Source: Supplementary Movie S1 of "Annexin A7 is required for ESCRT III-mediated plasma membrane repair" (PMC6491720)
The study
The authors injure the plasma membrane of cultured human breast cancer cells with a focused laser pulse and study what annexin A7 (ANXA7), a calcium- and phospholipid-binding protein, does in the response. ALG-2 is a calcium-binding protein reported to interact with the N-terminal end of ANXA7.

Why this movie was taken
To follow both proteins together in a living injured cell. MCF7-p95ErbB2 cells (MCF7 expressing truncated ErbB2) express ANXA7-RFP (red) and ALG-2-GFP (green); overlap looks yellow. The related figure describes the opposite tags, so the colour assignment follows the movie legend. Single merged panel, spinning-disk confocal, 37 °C, medium with 2 mM calcium. The laser irradiates about 1–2 µm² for under 10–100 ms; imaging starts before injury, but the exact frame and site are not given. The printed clock runs from 0 to 4 min 59 s, about 2 s per frame. Scale bar 10 µm. The small green square labelled 1 is unexplained. The paper notes that overexpressed ANXA7-RFP can form aggregates unrelated to injury.

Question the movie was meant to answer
Does the distribution of ANXA7 and of ALG-2 change after laser injury, where and when, and do the two behave alike?

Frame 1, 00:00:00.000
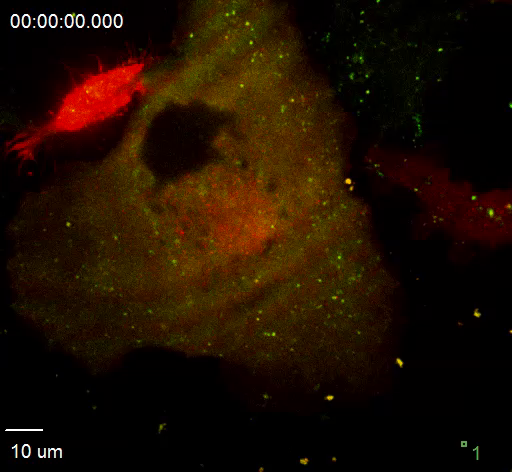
The plasma membrane of this large, spread breast cancer cell separates millimolar calcium in the medium from roughly 100 nM in resting cytosol, as known from cells generally. A laser hole would let calcium rush in, which threatens the cell but also signals where repair is needed. Annexins such as ANXA7 bind acidic phospholipids when calcium rises. ALG-2 is a small EF-hand protein that changes shape on binding calcium and then grips partners, including ANXA7 and, in other work, ALIX, which helps bring in ESCRT-III. The experiment asks whether injury draws both proteins to the wound, and in what order.

The cell looks at rest: both proteins spread through the cytoplasm, and neither gathers at any point along its edge. That fits low calcium, with most of each pool unbound to the plasma membrane. ANXA7-RFP is relatively stronger in a grainy central region, probably the nucleus or thick perinuclear cytoplasm. The adjacent void excludes both proteins and may be a large vacuole or a gap in the cell, though a nucleus is not ruled out. ALG-2-GFP also marks scattered puncta, possibly ER exit sites, where ALG-2 is known to bind Sec31A. Neighbours express the two proteins very unequally; one compact cell is packed with ANXA7-RFP.

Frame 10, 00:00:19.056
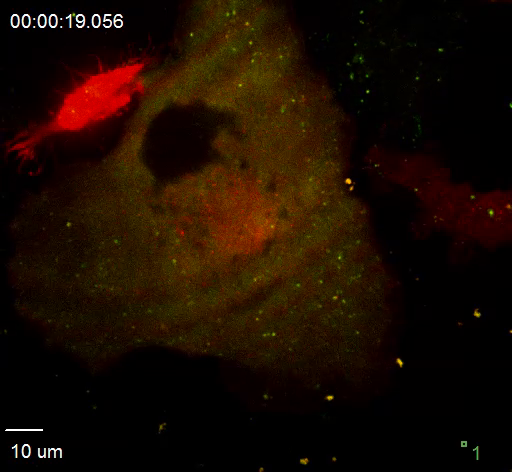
The cell still shows no repair response: neither ANXA7-RFP nor ALG-2-GFP gathers at the plasma membrane or at any new spot, and the edge neither retracts nor blebs. With no local recruitment, there is no sign that calcium has reached the level needed to draw either protein to a wound. The clock gains about one extra second between 8 and 13 s, which could be a pause for the laser pulse. If so, neither protein responds visibly within the next several seconds, though a timing gap alone does not establish injury.

The ALG-2 signal fades gradually, in cytoplasm and puncta alike. Neighbouring cells' puncta fade too, so photobleaching is more likely than leakage or calcium-driven release. Most ALG-2 puncta hold their positions, as expected of structures anchored in the cytoplasm and compatible with ER exit sites, though slow endosomes would look similar. The void keeps its outline, so it is not a freshly opened wound.

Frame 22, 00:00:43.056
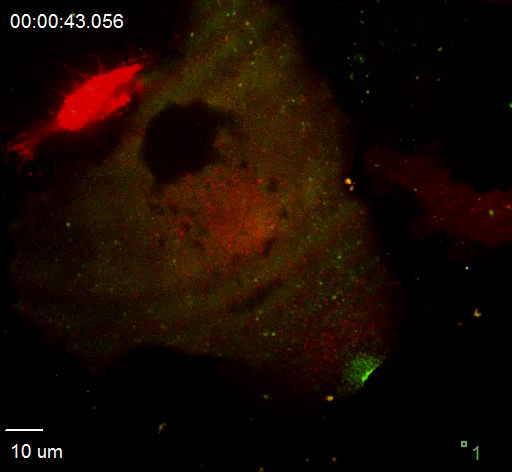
The cell has now been wounded, and calcium has very probably flooded in. Between 19 and 21 s the lower corner abruptly loses about 5 µm of its thin margin along roughly 15 µm of edge, torn away or collapsed, and an adherent particle beside it vanishes, which places the laser hit there. ALG-2-GFP begins gathering along the new edge in the same 2 s.

ANXA7-RFP responds just as fast, but through the whole cell. It condenses into puncta as far as 45–50 µm from the wound by 21 s and 75–80 µm by 23 s, so the front travels faster than 10 µm per second, as a calcium wave would. Hundreds of new puncta, with little added ALG-2, peak near 27 s, then mostly dissolve by 35–39 s, the farthest first, leaving fine ones nearer the wound by 43 s. Such reversible clustering suggests calcium loading ANXA7 onto membranes, then releasing it as calcium is cleared. Permanent overexpression aggregates would not behave this way, and neighbours show no such burst.

ALG-2 instead keeps accumulating, sharpening from a diffuse patch into a bright rim by 31 s and still brightening at 43 s. Probably calcium stays high there, or ALG-2 is held by partners such as ALIX. ANXA7 shows only a faint line along this rim, which may be partly spill-over from the far brighter ALG-2. The 8–13 s clock gap was therefore probably not the injury.

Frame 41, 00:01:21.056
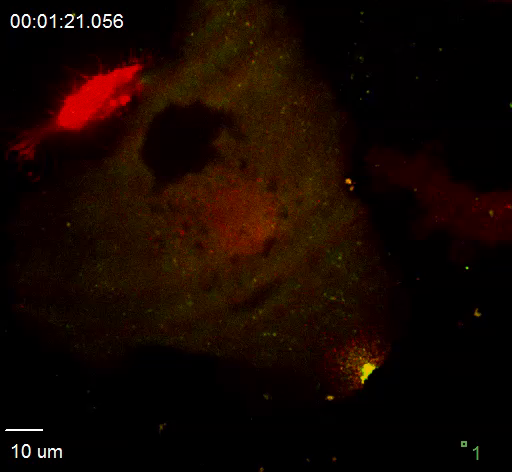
ANXA7 now joins ALG-2 at the wound, so the two proteins end up together but build up there at different times. ALG-2 condenses first: its patch at the injured corner thickens to about 5 µm, then contracts to a compact cap about 4 µm across, brightest near 61–63 s. ANXA7 begins to climb in this cap at about 61 s, gets roughly halfway by 69 s and is close to levelling off by 81 s. Meanwhile ANXA7 puncta disappear from the rest of the cytoplasm and survive in a zone shrinking toward the wound, leaving a halo of mixed puncta around the cap.

The shrinking zone fits calcium being cleared everywhere except near the injury, possibly as the hole closes, though neither calcium nor leakage is measured. ALG-2 already at the wound may capture ANXA7; alternatively, ANXA7 may bind membrane gathering there. Overlap at this resolution cannot show binding. The order also depends on the legend's tags: if the figure's opposite tags were correct, ANXA7 came first. In another breast cancer line, ANXA7 first covers a broad area and then focuses at a laser wound, while ALG-2 builds up progressively at the wound itself (PMC13374510), which favours the legend's assignment.

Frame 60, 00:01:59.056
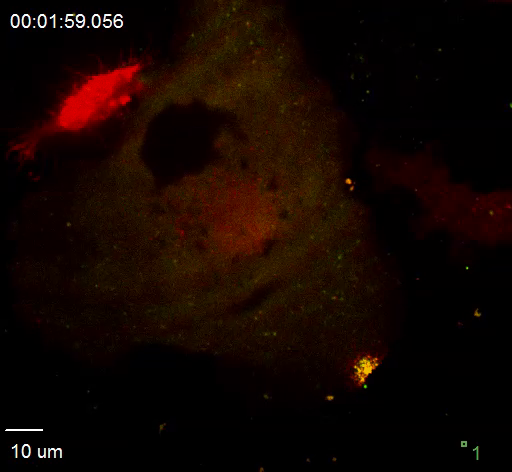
The wound response is now confined to the injury itself, and the cell may have begun discarding damaged membrane. The halo of ANXA7 puncta, close to 20 µm across at 81 s, shrinks steadily to a mixed cluster of about 7 µm, while the rest of the cytoplasm stays quiet. This continues the earlier trend and fits calcium dropping to resting levels ever closer to a closing hole.

The solid ALG-2 cap breaks up into packed puncta in which ANXA7 makes up a growing share, so some ALG-2 probably leaves or bleaches while ANXA7 stays. The grains could be clustered vesicles or folded, wounded membrane.

From about 101 s, an ALG-2-rich bead with little ANXA7 emerges at the cluster's outer margin, and by 119 s it sits apart. In other work, ALG-2 and ALIX recruit ESCRT-III, which pinches off damaged membrane. The bead could be such a shed fragment, but neither scission nor ESCRT-III is visible, and a thin tether may remain.

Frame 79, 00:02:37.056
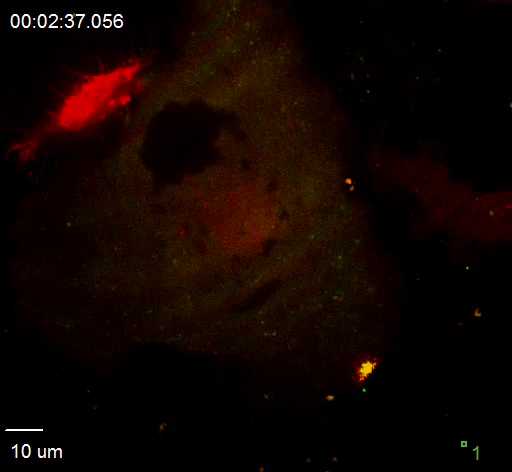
The cell keeps drawing its repair response into a smaller patch, with ALG-2 and ANXA7 now largely together at its centre. The loose cluster of about 7 µm at 119 s tightens to roughly 4–5 µm, and its separate puncta merge into a more continuous mixed core. ANXA7-dominated grains persist as a thin fringe, so ALG-2 occupies the tighter zone. The outer grains may release their proteins as calcium falls, or damaged membrane may be gathered inward by annexin crosslinking or actin contraction; these frames cannot separate the two.

The ALG-2-rich bead drifts about 1 µm farther outward while the cluster shrinks away from it, widening the gap. It does not return, which strengthens the case for shed membrane, though a thin tether remains possible.

No new ANXA7 burst appears elsewhere and the cell keeps its shape. Renewed large calcium entry is therefore unlikely, and the membrane has probably resealed, although no leakage marker tests this.

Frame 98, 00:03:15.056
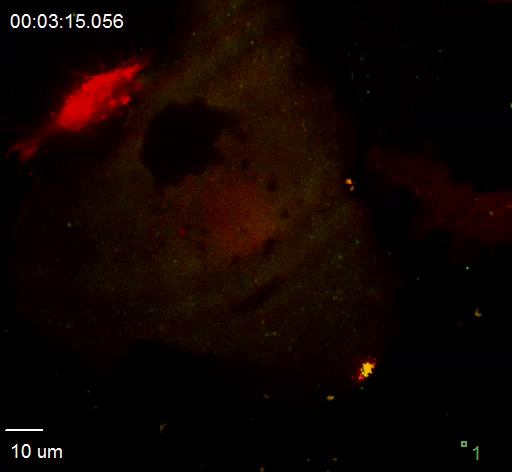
The repair response has slowed to a late consolidation phase: the cell keeps ALG-2 and ANXA7 together in a compact core at the injured corner, trimmed only slightly since 157 s to about 4 µm, with a sparser ANXA7-rich fringe. Proteins that persist this long after the calcium burst are probably held by the folded or crosslinked membrane, by each other, or by calcium lingering very locally; imaging cannot tell which.

The ALG-2-rich bead behaves differently. It stays apart from the core and keeps most of its signal until about 187 s, then drops within some 8 s to roughly a third of its earlier level. A separate ALG-2 spot outside the cell holds its brightness over the same time, so bleaching alone is unlikely. A loss this sudden suits a fragment that bursts or leaks its ALG-2, or one that leaves the focal plane. The bead also shifts about 0.7 µm back toward the cell, so its earlier drift is weaker evidence for shedding than I suggested.

Elsewhere the cytoplasm and perinuclear region stay quiet, consistent with a membrane that remains sealed.

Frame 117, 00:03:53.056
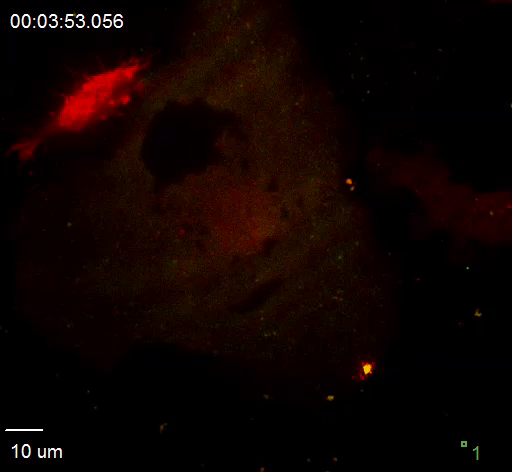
The cell is still tightening its repair site, slowly. The mixed ALG-2 and ANXA7 core at the injured corner loses its grainy outline and contracts from about 4 µm to roughly 2.5 µm, mostly in the first 20 s or so, and then changes little. A dimmer fringe rich in ANXA7 stays around it, so ANXA7 still covers a wider area than ALG-2. ALG-2 may be leaving the outer membrane first as local calcium falls, while ANXA7 stays bound to lipid; compaction of folded membrane would also shrink the core. Continued ALG-2 bleaching could exaggerate both the shrinkage and the shift toward ANXA7.

The ALG-2-rich bead has faded almost completely, so its fate as shed or tethered membrane can no longer be settled here.

Elsewhere, ANXA7 stays diffuse and the cell edge holds its shape. Nothing suggests a second calcium entry, as expected if the membrane has resealed, though sealing remains untested.

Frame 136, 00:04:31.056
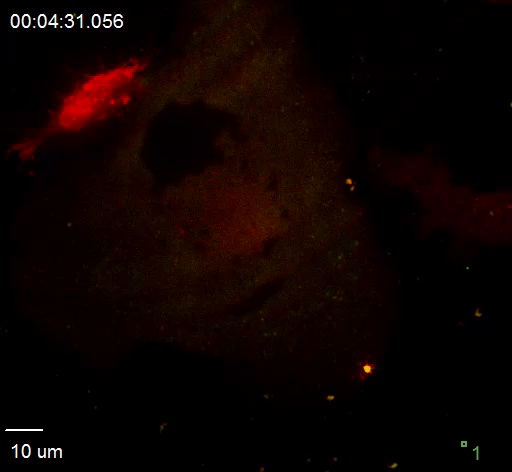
The cell has nearly finished condensing its repair site, and little else changes. The ANXA7-rich fringe keeps thinning, while the shared ALG-2 and ANXA7 core becomes a rounder, smooth-edged spot about 2 µm across that does not move from the injured corner. ANXA7 still covers more ground than ALG-2: its faint grains reach about 4 µm across, whereas ALG-2 is confined to the core. ANXA7 is probably leaving the outer membrane as the last local calcium is cleared, or that membrane is being drawn inward.

The core stays bright about four minutes after the injury, although a calcium rise normally ends much sooner in a resealed cell; because it sits at the display's limit, slow losses from its centre would be hidden. The proteins there are therefore probably trapped in a stable plug of crosslinked membrane, or in a fragment awaiting removal, although slow exchange cannot be excluded. No shedding or uptake is visible. The rest of the cytoplasm stays diffuse, with only slow fading that fits bleaching.

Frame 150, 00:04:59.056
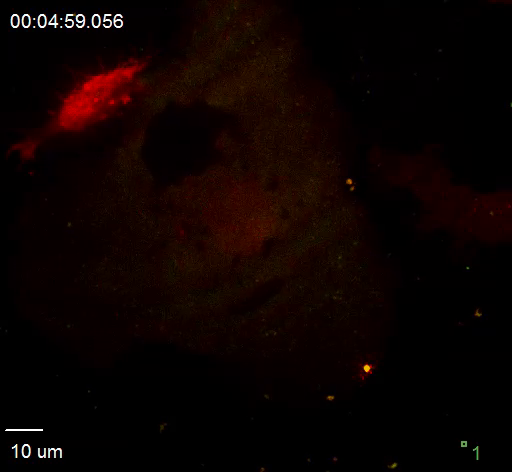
The repair site has reached a near-steady state: the cell holds ALG-2 and ANXA7 in the same core, about 2 µm across, at the injured corner, with no further movement, shedding or uptake. Since the core has almost stopped shrinking, most of the gathering was over before this interval, and the proteins probably sit on stable, crosslinked membrane; without a bleaching-recovery test, slow exchange remains possible. Faint ANXA7-rich grains still surround the core out to about 4 µm across, wider than ALG-2.

The cytoplasm shows no new ANXA7 burst and the cell stays spread, although the margin lost at the injured corner has not grown back. This fits a sealed membrane with a lasting scar, though no leakage dye or calcium sensor proves it.

Overall, both proteins respond to injury but not alike. ANXA7 clusters briefly throughout the cell and then concentrates at the wound, whereas ALG-2 accumulates there from the start. They finish together, which is compatible with ALG-2 helping to retain ANXA7 but does not show that it does, and the order depends on the legend's tags.

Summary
A membrane wound lets extracellular calcium into the cytoplasm, which can recruit calcium-binding repair proteins. Until 19 s, ANXA7 and ALG-2 are mostly diffuse, with ALG-2 also in puncta. Between 19 and 21 s the cell is evidently wounded: one corner loses about 5 µm of its thin margin, ALG-2 starts gathering along the new edge, and ANXA7 condenses into puncta whose front crosses the cell at more than 10 µm per second. Most ANXA7 puncta dissolve by 35–39 s, probably as calcium is cleared, and the rest become restricted to a shrinking zone around the wound. ALG-2 forms a bright rim by 31 s and a compact cap by 61 s; ANXA7 climbs in the cap from about 61 s and overlaps it strongly from about 69 s. The mixed site then contracts from about 7 µm at 119 s to 4–5 µm at 157 s, and its core to 2 µm by 271 s, changing little afterwards. This fits folding or crosslinking of damaged membrane. The lost margin does not regrow, but the cell otherwise stays spread with no second burst, so it has probably resealed; calcium and leakage were not measured.

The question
Both distributions change, but not alike. By the movie legend, ALG-2 accumulates at the wound within about 2 s of the injury and stays there. ANXA7 first clusters transiently through the cell, then concentrates at the wound, building up from about 61 s; a faint earlier line along the ALG-2 rim may be spill-over. They finish in one core with a wider ANXA7-rich fringe. The movie answers where and when clearly, from the 43, 157, 233 and 299 s frames and the 19–23 and 61–81 s sequences. It answers which protein leads at the wound only partly: opposite tags in the figure would reverse the order, although other work, with broad then focused ANXA7 and progressive ALG-2 (PMC13374510), favours the legend. It does not show binding, dependence of one protein on the other, or a need for either in repair. Work by the same group reports that ANXA7 and ALG-2 form a complex that aids ALIX recruitment, ESCRT-III assembly and shedding (PMC10860759).

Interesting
ANXA7 clusters reversibly across the whole cell, far beyond the wound, with little added ALG-2 in the puncta. This may report a calcium wave loading ANXA7 onto internal membranes or vesicles. In the paper's movies of ANXA7-CRISPR cells expressing both proteins, by contrast, many of the puncta after injury contain both. I am confident of the clustering, less so of its cause. Calcium imaging, organelle markers and a calcium-binding mutant of ANXA7 would test it.

An ALG-2-rich bead with little ANXA7 separates from the wound at about 101–119 s, then loses its signal abruptly at about 187–199 s. It could be membrane shed by ESCRT-III, with the two proteins sorted apart. Confidence is low because neither scission nor a tether was resolved. The main core is not shed here, but in one of the other movies expulsion takes more than ten minutes, longer than this recording. Imaging CHMP4B and a membrane dye, with ESCRT inhibition, would test it.

Dark gaps in the cytoplasm, including a long one between the nuclear region and the wound, persist and deepen after injury: the long gap is about a quarter dimmer than its flanks before the hit and about 40% dimmer by 119 s. They could be vacuoles or membrane compartments swelling after injury. Confidence is low, since focus drift could also sharpen them. Z-stacks with a fluid-phase dye and ER or lysosome markers, plus uninjured controls, would test this.

